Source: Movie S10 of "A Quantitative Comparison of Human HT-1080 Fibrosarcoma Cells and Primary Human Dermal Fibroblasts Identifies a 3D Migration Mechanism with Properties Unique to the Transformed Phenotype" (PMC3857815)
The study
The authors compare migration, shape and adhesion of human HT-1080 fibrosarcoma cells and primary human dermal fibroblasts, using defined 2D surfaces and 3D hydrogels ("synthetic ECM": poly(ethylene glycol) crosslinked with a protease-degradable peptide and carrying the adhesion peptide RGD).

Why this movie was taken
It is a drug test on HT-1080 cells embedded in the 3D gel (220 Pa shear modulus, 1000 µM RGD peptide). Left panel, labelled Control: DMSO. Right panel, labelled Blebbistatin: 10 µM of this myosin II inhibitor. Per the methods, imaging began 2 hours after adding the drug, which stayed on throughout. No fluorescent marker is mentioned; the images are greyscale, apparently brightfield. Each frame is a minimum intensity projection through the middle 500 µm of a gel about 1000 µm thick, so cells at different depths are flattened together. One frame every 15 min; printed clock (Hr:Min) runs from 00:00 to 05:45. Scale bar 50 µm.

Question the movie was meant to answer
How do the shape and movement of HT-1080 cells in the 3D gel compare with and without the myosin II inhibitor?

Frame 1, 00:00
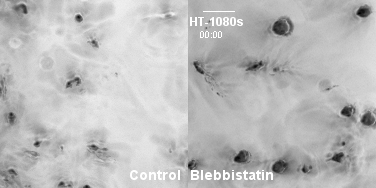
HT-1080 fibrosarcoma cells are embedded in a gel that they must both grip and open. Integrins bind the RGD peptide, actin polymerisation pushes protrusions out, and secreted or surface proteases can cut the crosslinks, since the mesh of such PEG gels is generally far smaller than a cell. Myosin II pulls on actin to tense the cortex, load the adhesions and retract the rear. In other 3D systems, cortical tension also keeps tumour cells rounded and drives blebbing. Blebbistatin blocks myosin II's motor cycle while leaving actin assembly largely available, so the test asks which parts of shape and movement need contraction.

The drug has already acted for two hours, so this is a treated state with no pre-drug baseline. Control cells are mostly compact and irregular; the one in the close-up is bent into an arch, perhaps caught mid-deformation. The blebbistatin population is mixed: several cells remain large and rounded, while others extend thin, branching processes, notably the cell at the panel's left edge and the elongated cell near it. Those processes probably reflect protrusion unopposed by contraction, or tails that were not retracted. Because depths are flattened together, some apparent branches could belong to neighbouring cells. One frame cannot show migration.

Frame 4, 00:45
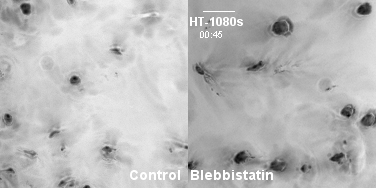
Control cells are changing shape and travelling within a single 45-minute interval, so the gel is no fixed cage for them. The cell near the upper middle of the control panel moves about 35–40 µm: by 00:30 its compact body has a thin process ahead of it, and by 00:45 the body lies where that process was. That sequence fits protrusion through the mesh, then contraction pulling the body forward. Others shift by 20–30 µm, including the lower-left cell, which elongates as it goes.

The arched cell draws its arms in stepwise and ends round, almost in place. This supports the idea that it was mid-deformation. Probably cortical contraction pulled in the arms; rounding for mitosis is the main alternative, which a later division would reveal.

Blebbistatin-treated cell bodies barely move. Processes persist on the left-edge cell, and one lower cell extends a thin process without its body following, suggesting that protrusion continues but is poorly coupled to translocation.

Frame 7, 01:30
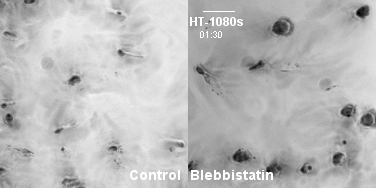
Control cells alternate between extending a process and moving the body, and here several are in the extending phase. The cell that travelled earlier now advances its body only about 10 µm over 45 minutes, while from 01:00 it grows a thin process about 30 µm long. The lower-left cell compacts, then sends out a similar thin process. These are probably actin-driven probes into the mesh, and myosin II may later pull the body after them; if the bodies don't follow, they could instead be trailing tails. The formerly arched cell leaves its round state and elongates without dividing, which weakens the mitosis explanation.

Blebbistatin-treated bodies stay nearly fixed, with drifts of several micrometres at most. The left-edge cell keeps its branches, but the lower-left cell loses most of its thin process without moving, and the angular lower-right cell draws in its points and becomes compact. So some withdrawal persists, perhaps through actin disassembly, membrane tension or residual myosin activity. Staying round may partly reflect confinement by uncut gel.

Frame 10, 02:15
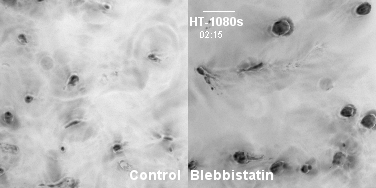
Control cells now complete the cycle: their bodies follow the processes they sent out, so these were leading protrusions, not trailing tails. The travelling cell is drawn out along its whole process at 01:45, has gathered at the far end by 02:00 and sits about 50 µm from its start by 02:15. Most of that distance is covered in the first 30 minutes. Two others, near the left edge and below centre, move about 40 and 25 µm along their own processes. Probably the front grips RGD while myosin II squeezes the body through the narrow path and withdraws the rear.

Blebbistatin-treated cells still extend without that follow-through. A rounded lower cell grows a process of roughly 25 µm, yet its body shifts only a few micrometres. The elongated cell stretches almost in place, and fine branches beyond it spread further, though they may belong to another cell. Actin-driven extension therefore persists, while hauling the body appears impaired, as expected if that step needs contraction. A delayed advance remains possible.

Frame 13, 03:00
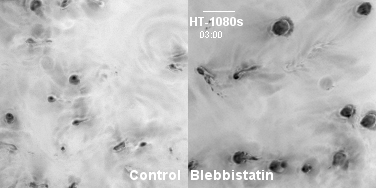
Control cells repeat the probe-then-haul cycle, and the haul often comes in bursts. The travelling cell lengthens a thin process while its body creeps forward until 02:45; then the body jumps about 20 µm along that line by 03:00. A compact cell at the lower right moves about 14 µm by 02:30 as a straight extension, roughly 30–40 µm long, appears ahead of it; it pauses, then moves nearly 25 µm along that line in the last 15 minutes. The small left cell advances about 35 µm in unequal steps of roughly 6, 18 and 11 µm. Such bursts fit myosin II tension overcoming confinement by the mesh, though the pace of gel cutting ahead could also set them.

Among blebbistatin-treated cells, the elongated one lengthens its new process away from its earlier branches, and a dense knob forms at the tip from 02:45, some 35 µm from where the cell had been densest. About two fifths of its dense material lies at that end by 03:00, while the rest stays along its old position. Cytoplasm has probably flowed into the process without the whole body following, though a depth change could contribute. The lower rounded cell shortens its process without advancing, so residual retraction continues. The large round cells stay put.

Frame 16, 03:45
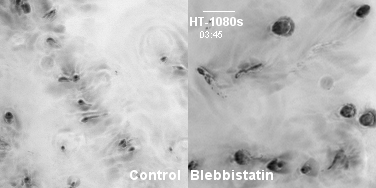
Control cells show the haul in a steadier form. The small cell below the rounded one moves about 45 µm along the line of its process, in steps of roughly 13–18 µm every 15 minutes, then shows a new process by 03:45. A compact cell at the lower right moves about 20 µm toward its neighbour, mostly after 03:15. The rounded cell becomes angular, then sends out a thick arm by 03:30 that swells at its end, leaving two dense bodies about 20 µm apart joined by a thin neck. This could be cytokinesis, but in the study's Movie S3 a dividing HT-1080 cell first cleaves into two equal, touching spheres. Arm first, then swelling, fits better with one cell pouring its contents through a tight path; depth overlap could also mimic it.

Under blebbistatin, a large lower-right cell loses its rounded outline from 03:15 and becomes branched and spread, nearly in place. Weak cortical tension probably lets protrusions remodel it without moving it. The elongated cell's knob fades by 03:45 and its dense material spreads back along its length, consistent with internal redistribution rather than migration. The lower-left cell's process appears to reach about 35–40 µm, close to the next cell, while its body stays put; shading from that neighbour could exaggerate the length. Other large round cells remain put.

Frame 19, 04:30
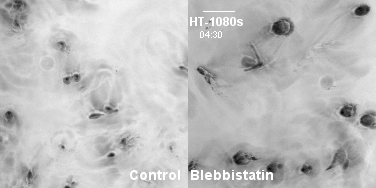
Control cells keep hauling their bodies into their own processes, with bursts that start fast and slow down. The cell below the dumbbell moves about 45 µm along its process in steps of roughly 23, 13 and 11 µm. Its elongated neighbour advances about 14 µm while its process tip gains no ground, as expected if an anchored front draws the body forward. A lower-right cell covers about 30 µm in 30 minutes, past its neighbour, then almost stops.

The dumbbell persists as two similar bodies that change shape separately, then round up and draw closer, to about 14 µm, perhaps still bridged. Similar sizes would suit cytokinesis, but the daughters in the study's Movie S3 move apart after cleaving, so this approach favours one cell pulling its two lobes back together. Neither reading is settled.

Under blebbistatin, the elongated cell opens after 04:00 into a fan, with a new arm about 35 µm long by 04:30 but no clear net travel; the pale round patch beside it could be another cell. The lower-left cell withdraws most of its long process by 04:15, again without moving its body. The lower-right cell gathers into pointed lobes in place. Actin-driven remodelling thus continues, probably without enough contraction for hauling.

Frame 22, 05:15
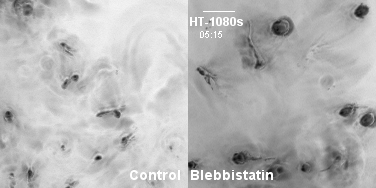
Control cells keep moving along their own processes, and the dumbbell now looks unlike a clean division. The lower cell advances about 20 µm in steps of roughly 4, 10 and 7 µm, so its earlier stop was a pause. In the neighbouring pair, one cell rounds up as it shifts about 15 µm by 04:45, while the other stretches toward it until they touch or overlap by 05:15. One lobe of the dumbbell becomes thin and ragged at 04:45, the two draw together into one comma-shaped mass at 05:00, and two lobes reopen by 05:15. The same cell pulled in two arms and rounded up at the start of the movie, so repeated splitting and fusing by one deformable cell is the likelier reading. In the study's Movie S19, an HT-1080 cell likewise forms two lobes on a thin neck, then absorbs one. Bridged daughters are not excluded.

Under blebbistatin, the lower-left cell extends its process by about 20–25 µm, mostly by 04:45, but growth then stalls and the body stays put. The fan-shaped cell loses its side arm while its remaining arm lengthens by roughly 35 µm, its base nearly fixed. Protrusion and selective withdrawal evidently continue; probably too little contractile force remains to haul bodies through the mesh.

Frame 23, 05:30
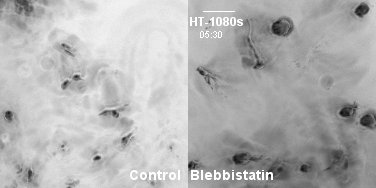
Blebbistatin-treated cells withdraw thin processes here without their bodies advancing, so probing fails to become travel. The lower-left cell loses roughly 15–20 µm of its process, undoing much of its earlier extension; its body becomes more angular but barely shifts. The right-hand cell beside the large round one loses a faint process of about 20 µm and keeps a short, spiky tuft on the same side. Retraction this quick probably reflects actin disassembly, weak adhesion, membrane tension or residual myosin at this dose. A process moving out of focus could also seem to disappear. The fan-shaped cell's long arm holds its length.

Control cells move little in these 15 minutes. The touching pair compacts as its trailing end draws in about 5 µm, consistent with rear contraction. The dumbbell's lobes part slightly, to just over 20 µm, still apparently linked, so division versus squeezing remains unresolved.

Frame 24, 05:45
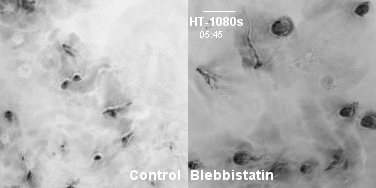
Blebbistatin-treated cells end the movie still remodelling their surfaces without travelling. The fan-shaped cell's long arm, stalled a moment ago, appears to reach a further 20 µm or so as a faint, curved extension, while its base stays fixed. The lower-left cell rounds up while its process tip holds, so the recent retraction has paused. The tufted cell's short spikes splay more clearly from an almost fixed body, and the lower-right cell keeps its pointed lobes in place. Probably actin still builds these extensions while myosin II is too inhibited to haul the body, though focus shifts could reveal or sharpen fine processes.

In the control panel, the touching pair draws in its trailing end by about 7 µm as a process stands out more clearly at the other end, consistent with rear contraction paired with protrusion. The dumbbell's lobes become rounder but stay about 20 µm apart; division remains unproven.

Over the series, control cells repeatedly move their bodies along processes, whereas most treated cells are either rounded or branched and nearly stationary. Contraction thus seems needed more for translocation than for protrusion here.

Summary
HT-1080 cells travel through this gel by extending a process, presumably anchored through RGD, and then moving the body along it, probably aided by protease cutting and myosin II tension. In the study's Movie S1, cells given an MMP inhibitor hardly move, which supports the protease step. Control cells did this repeatedly. One probed by 00:30, followed by 00:45, extended again by 01:30 and lay about 90 µm from its start by 02:15. Another covered roughly 175 µm between 01:30 and 04:45, and two more ended over 90 µm from where they were at 01:30. Not every control cell travelled: one at the left edge stayed nearly in place throughout, and the formerly arched cell became a dumbbell near 03:45, fused at 05:00 and reopened, without clear travel.

Blebbistatin-treated cells kept remodelling without sustained travel. Of eight bodies that could be followed, seven ended within about 5 µm of their start and the left-edge cell within about 11 µm. The lower-left cell extended and withdrew its process several times, up to about 40 µm, its body almost fixed. The lower-right cell changed from compact at 01:30 to branched by 03:45. The elongated cell moved part of its dense material into a new process, took it back, then reshaped into a long arm by 05:15.

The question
Control cells have small, compact or elongated bodies, often with one main process, and many travel tens of micrometres or more. Treated cells are mostly large and round or thinly branched, and show little net movement. Compare 00:00, 01:30, 03:45 and 05:15: control cells relocate, while most treated bodies keep their places. Frames 05:15–05:45 show process extension and withdrawal continuing under the drug. The movie answers partly: the contrast is clear here, but it shows one field per condition, one dose and no pre-drug baseline, and the projection hides depth movement. The link to myosin II rests on the drug's specificity. Inhibition may be partial: in collagen, 20 µM blebbistatin blocked contraction by HT1080 cells almost fully, and the cells stayed viable (PMC9110550), but this movie used 10 µM. Population speeds need tracking of many more cells.

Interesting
1. Round treated cells look about 20–30 µm across, roughly twice the width of many control bodies. Weaker cortical tension, swelling or failure to enter narrow paths could explain this. Cells stopped by the MMP inhibitor in Movie S1 also include many large round ones, and its control has some, so size may go with not migrating rather than with myosin II itself. I am fairly sure of the difference in this field, not of its cause; focus may contribute. Confocal volume measurements before and after drug, then washout, would test it.

2. Treated cells split into round and branched forms, and the lower-right cell switches between them. Local gel cutting may decide whether protrusion can escape confinement. The switch is clear, the cause a guess. Combine blebbistatin with a protease inhibitor, or vary crosslinking, and image a fluorogenic degradable crosslink.

3. The control dumbbell ends as two rounded lobes about 20 µm apart. The same cell was an arch at 00:00, round at 00:45 and 03:00, and briefly one mass at 05:00, so one cell repeatedly splitting its contents between two lobes seems likelier than division. Movie S19 shows an HT-1080 cell doing this and reabsorbing a lobe, whereas dividing cells in Movie S3 cleave into equal spheres and move apart. I am moderately confident. Nuclear and membrane labels with longer imaging would decide.

